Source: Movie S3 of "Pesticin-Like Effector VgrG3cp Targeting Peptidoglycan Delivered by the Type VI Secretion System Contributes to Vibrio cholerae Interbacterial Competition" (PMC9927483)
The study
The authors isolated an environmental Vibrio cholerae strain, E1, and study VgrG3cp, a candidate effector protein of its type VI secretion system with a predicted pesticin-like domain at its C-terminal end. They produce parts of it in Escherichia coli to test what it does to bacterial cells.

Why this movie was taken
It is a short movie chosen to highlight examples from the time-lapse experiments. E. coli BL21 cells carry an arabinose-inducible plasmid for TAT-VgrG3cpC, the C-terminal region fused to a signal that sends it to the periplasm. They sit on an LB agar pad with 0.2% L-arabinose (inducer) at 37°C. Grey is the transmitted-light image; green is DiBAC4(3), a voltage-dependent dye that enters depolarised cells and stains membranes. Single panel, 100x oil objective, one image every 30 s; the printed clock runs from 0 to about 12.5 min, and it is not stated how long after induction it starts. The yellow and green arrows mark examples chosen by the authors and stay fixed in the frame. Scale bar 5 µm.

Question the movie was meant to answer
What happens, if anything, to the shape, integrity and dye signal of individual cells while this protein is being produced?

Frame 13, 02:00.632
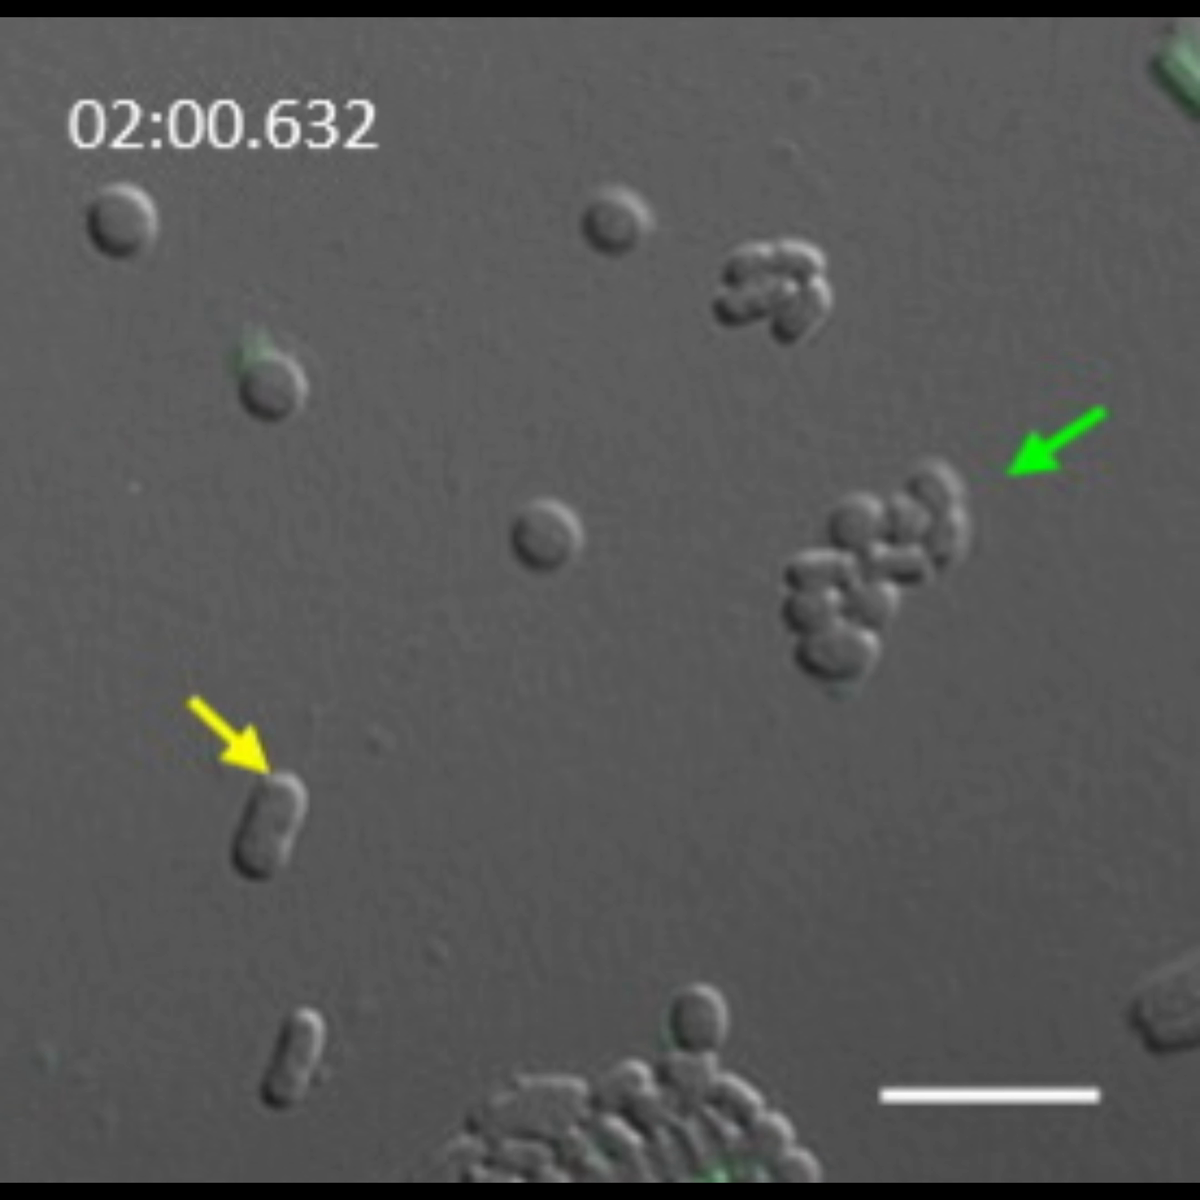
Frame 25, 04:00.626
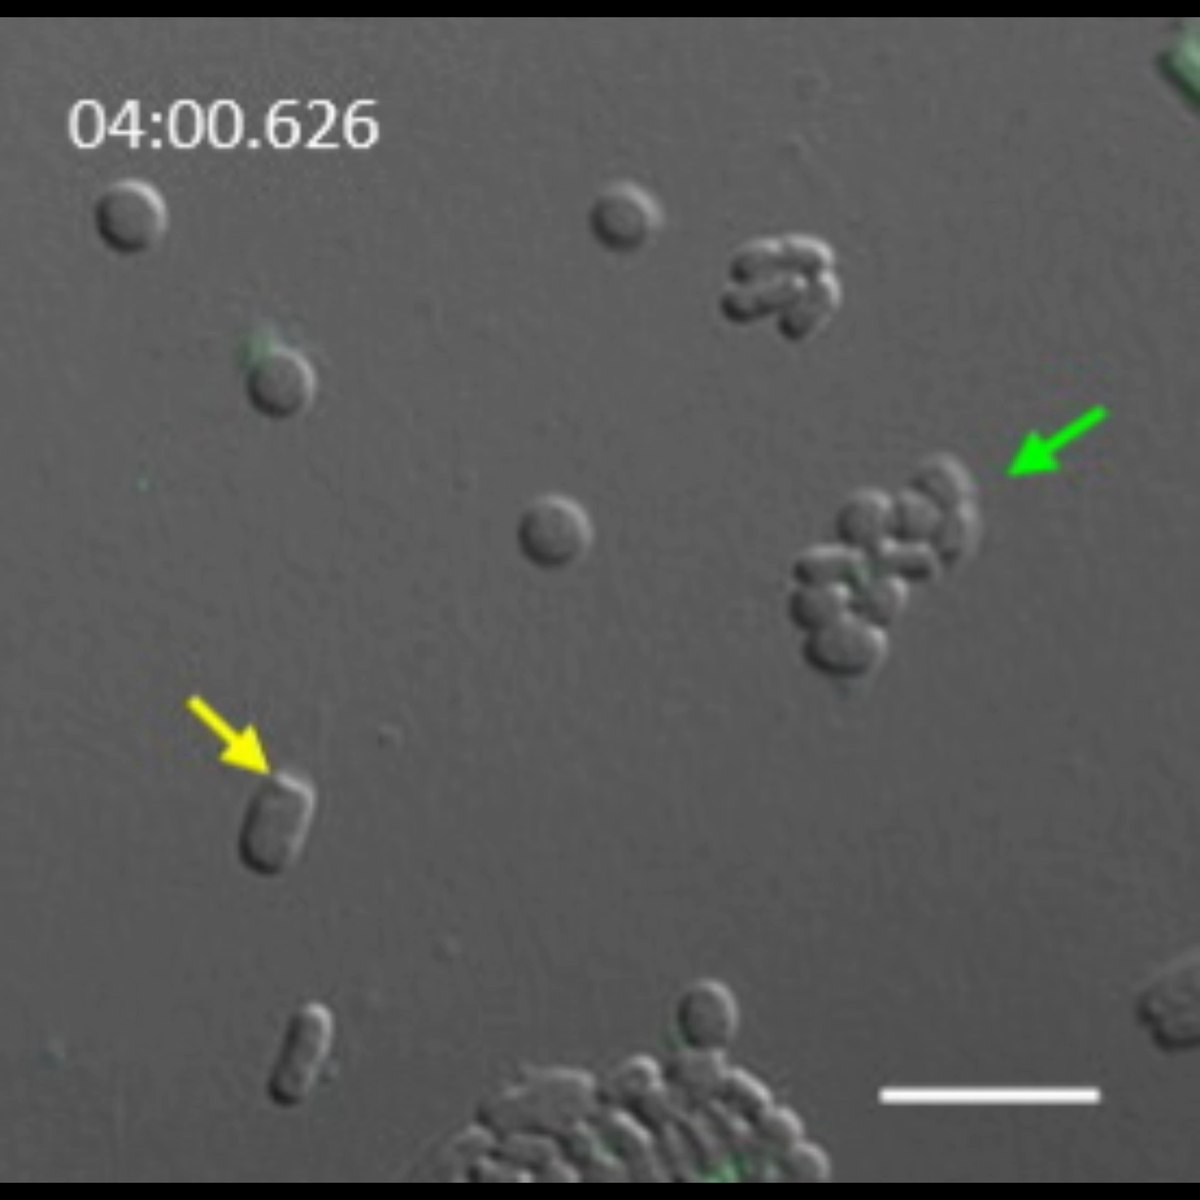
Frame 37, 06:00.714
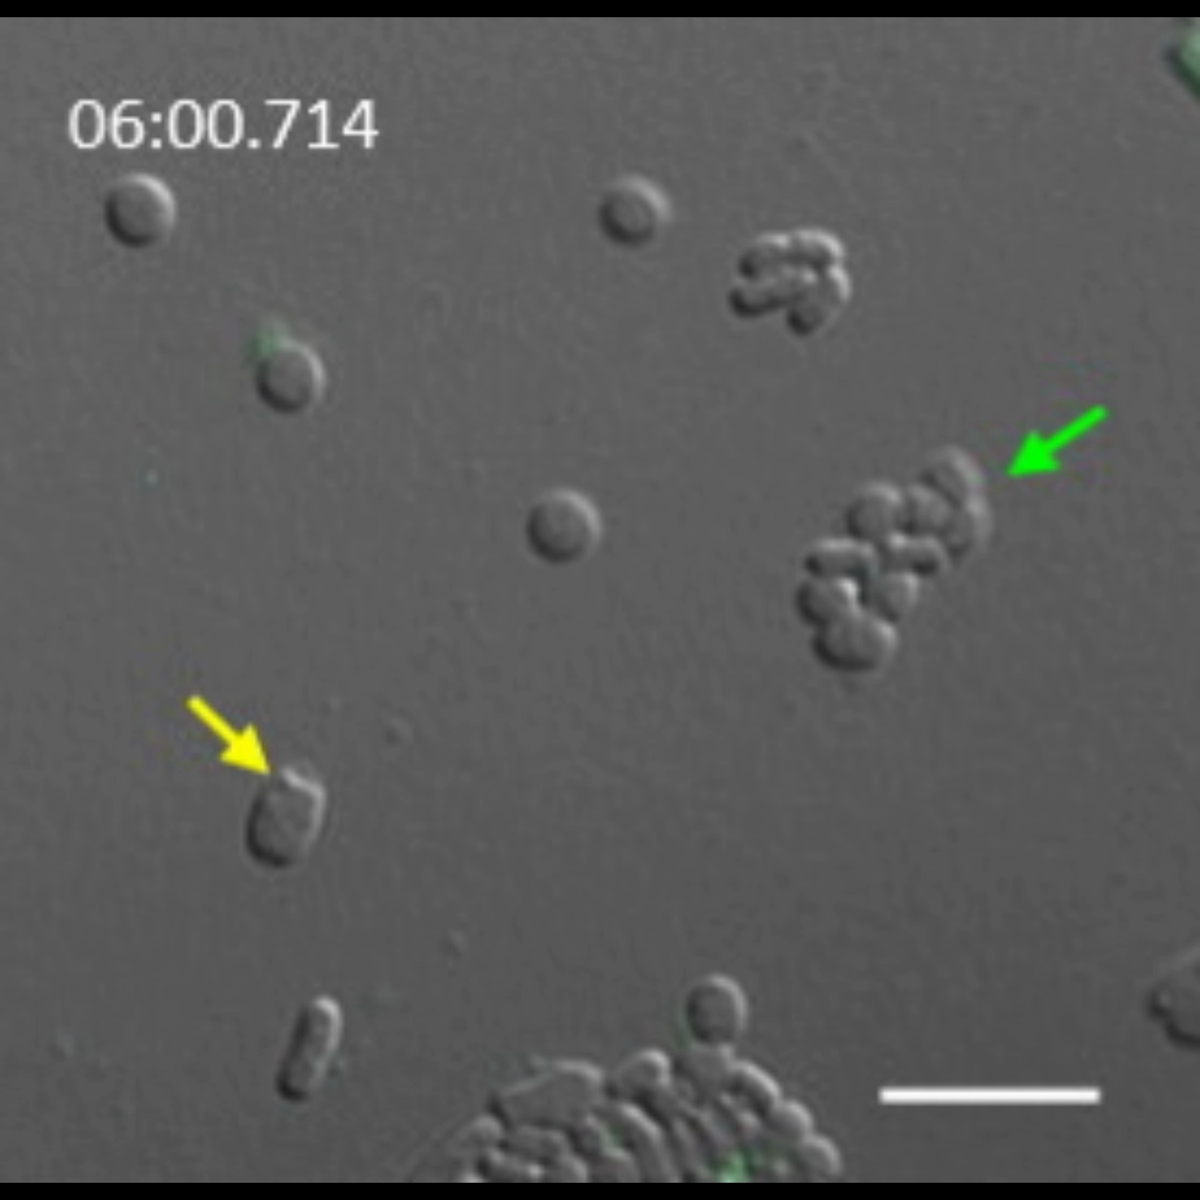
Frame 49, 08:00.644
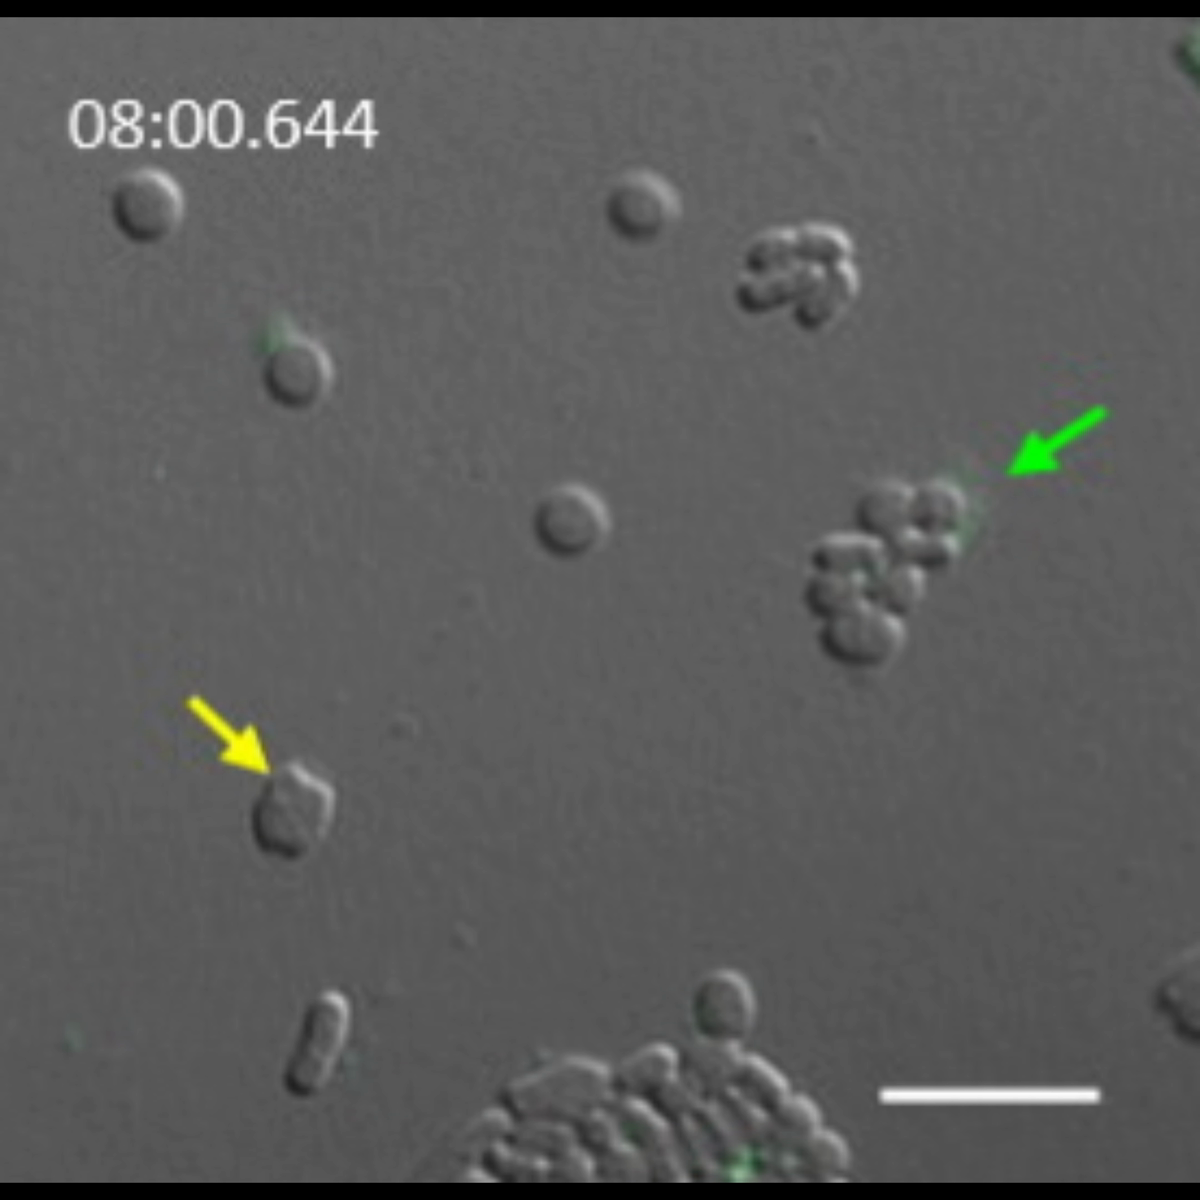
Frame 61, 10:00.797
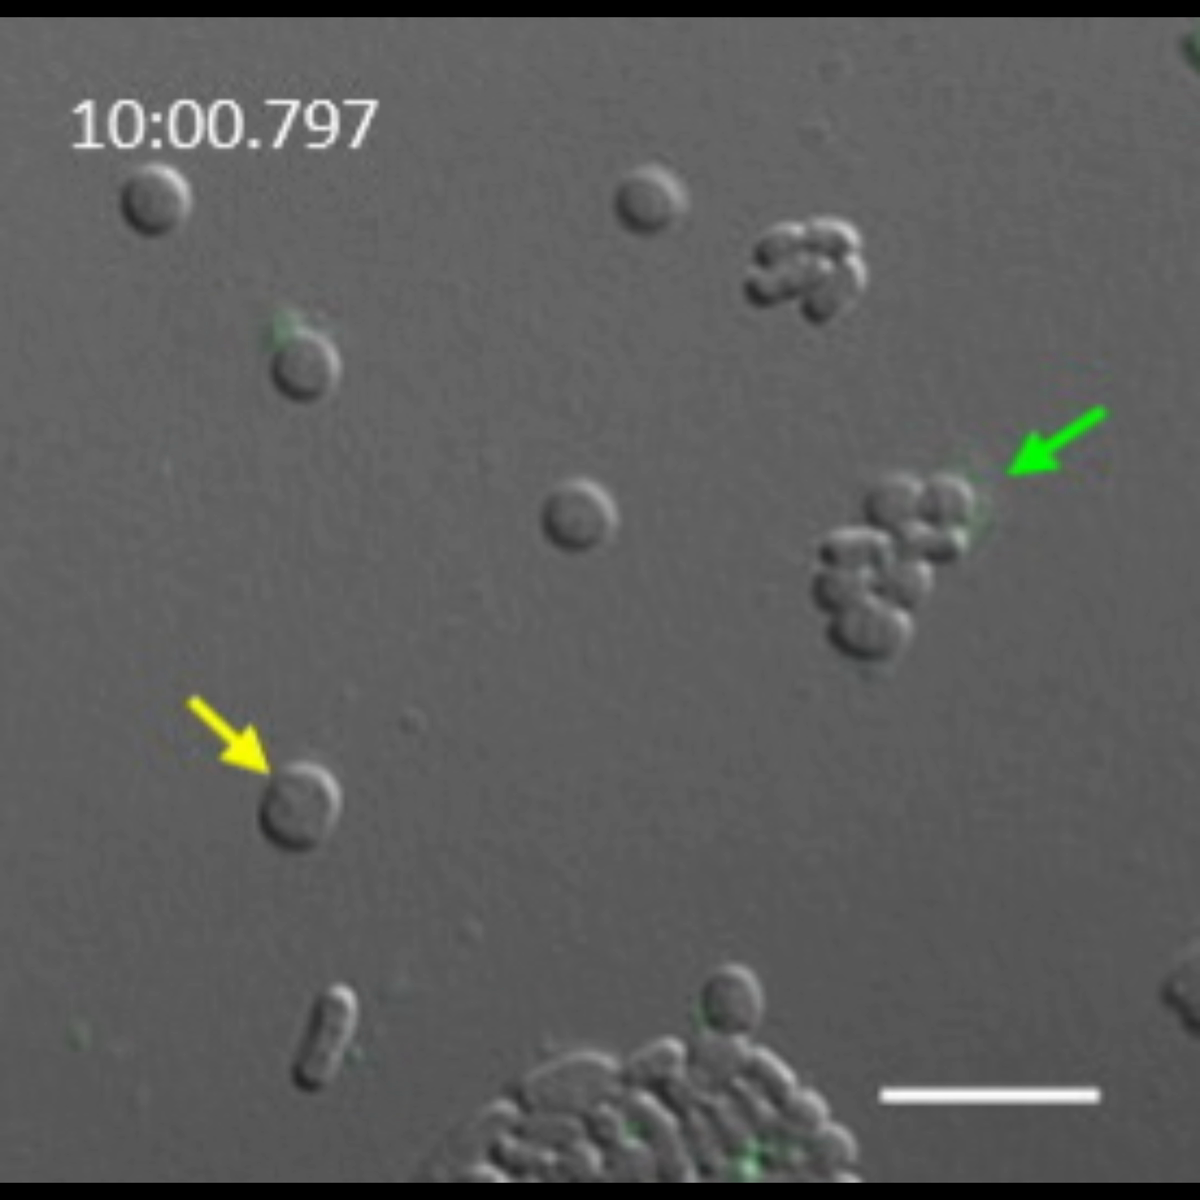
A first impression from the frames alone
The cell body dents inward beneath a faint outer dome and later refills it, which is hard to explain by turgor pushing out a weak wall. Seen: while the cell widens, its dense body becomes boxy and concave at one pole. A low-contrast dome spans the notch at about 06:00-07:00, the other end dents slightly by 08:00, and both dents are filled by about 09:00, with no dye entry. Established: a pressurised cytoplasm pushes its membrane outward, and inward polar bays form when the pressure across the inner membrane falls locally, as in plasmolysis. Inference: the periplasm may briefly match the cytoplasm in osmotic pressure, perhaps because cut peptidoglycan fragments accumulate there and draw in water until they leak out or are recycled. Stiff wall remnants at the corners, or an outer-membrane bleb beside a dent, are alternatives. Only one clear example exists.

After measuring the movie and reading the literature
Cell body pulls away from its old tip
In one bacterium (1 of 1 seen turning from rod to ball while making a wall-cutting toxin), the dense cell body pulled back about 0.4 micrometre from one tip, left a faint cap near where the tip had been, dented very slightly there, and then partly moved back.

What cannot be tested comes first. This is one cell (1 of 1 isolated rod-to-ball transitions in Movie S3), no membrane or wall is labelled, and no other movie offered a second transition in the frames viewed. Cause and mechanism are therefore inference.

The event itself is real. The movie contains 26 distinct images. The yellow-arrow cell shortens from 2.64 to 1.95 um and widens from 1.05 to 1.58 um. With drift removed, the bright rim of its dense body at the arrow-side pole retreats 0.40 um by frame 46. The faint outer edge there moves in only 0.06-0.19 um, depending on threshold and angle, so it lags without being fixed. The rim-to-edge distance goes from 0.27 to 0.59 um and ends at 0.44 um. It stays at 0.25-0.32 um in the same frames in two round cells, a rod that does not round, and the flank of the same cell; the opposite pole changes little, 0.24 to 0.33 um. A shoulder also brightens at this pole from about 0 to 13-15 grey levels. Focus or edge halo alone is thus unlikely.

The dent is the weaker part. Its apparent depth is 0.04-0.05 um over frames 34-52, against at most 0.034 um before and 0.03 um in controls. That is below optical resolution, and the body reconstruction did not resolve it, though it is clear by eye. The dent at the other end is visual only. No dye rise is seen.

Two corrections follow. The cap starts at about 03:00-03:30, before the dent; and it is not refilled, since the body regains about a third of the distance.

The body keeps its area during the dent and the pad is low-salt, so whole-cell plasmolysis is unlikely. The plainest account is that the body relaxes towards a ball beneath a lagging envelope, with the periplasm collecting at the pole. Pinning by wall remnants or a local pressure balance could then make the hollow. An osmotic load from wall fragments is possible (compare) but not needed. The first reader's reasoning is therefore only partly supported.

The paper reports the rounding; Fig. 2 and the movie legend show no cap or dent. The nearest work is in V. cholerae, where tagged spheroplasts show a crescent periplasm and cytoplasm pushed aside with persistent poles. What remains new is a single timed example in E. coli making this effector.

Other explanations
The first two concern only the cause of the hollow and are compatible with the main explanation.
1. Wall remnants or attachments pinning the body, about 50% as cause of the hollow. For: boxy corners; wall-labelled poles persist in V. cholerae. Against: no wall label here.
2. Osmotically loaded periplasm from cut wall fragments, about 13% as main cause. For: inward curve under a cap that later partly closes; wall polymers can crowd the periplasm (PMC8820737). Against: cap precedes dent, body does not shrink, relaxation in shape alone can give the gap; no fragment or pressure measurement.
The rest are alternatives to the main explanation.
3. Outer-membrane bleb beside a dent, about 17%. For: one-sided cap, no membrane label. Against: the outer edge never moves outward.
4. Focus, DIC halo or compression, about 10%. For: low contrast, a round cell with a steady shoulder of 5-8 levels, dent below resolution. Against: gap widens only at this pole and not in two round cells, a rod or the flank.
5. External plasmolysis, about 3%. Against: low-salt pad, no dent in neighbours, body grows.

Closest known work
Nearest: PMC10602287 (opened): V. cholerae L-arabinose spheroplasts with tagged periplasm and cytoplasm; rod-to-sphere change with an enlarged crescent-shaped periplasm. Same: a one-sided gap between body and envelope. Differs: species, trigger, and it starts with a bleb. Left as new: one E. coli cell making this effector, the cap left at the old pole with its 30 s time course, and the slight transient hollow.
PMC4401780 (opened): V. cholerae under wall-synthesis inhibitors; periplasm in one compartment, cytoplasm pushed aside, wall-labelled poles persist. Differs: drug-induced, mostly midcell blebbing.
PMC9239132 (opened): SAR endolysin rounds E. coli, spheres when the outer membrane holds; no gap described in passages read.
PMC8820737 (opened): soluble wall polymers crowd the periplasm; no such dent in passages read.
PMC8386018 (opened): polar plasmolysis in E. coli nlpI/mlaE mutants by electron microscopy; static, different cause.
PMC11893102 (opened): TseP; no rounding sequence in passages read.
PMC8372035 (not opened, abstract only): beta-lactam lysis mechanics.

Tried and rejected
Raw DIC thresholding failed in many frames; its areas and solidities were discarded. Convexity defects of the reconstructed body were at noise level (upper pole 0.02-0.10 um) and do not support timing of either dent. The 25% rise in summed phase is not read as mass, as background rises about 9%. Control round1 failed in a check. S2 clusters and capped cells were followed without a clean isolated transition. The claim that the outer edge is stationary was narrowed after a check: it moves in 0.06-0.19 um. The small widening at the opposite pole (0.24 to 0.33 um) is not claimed as a second cap.

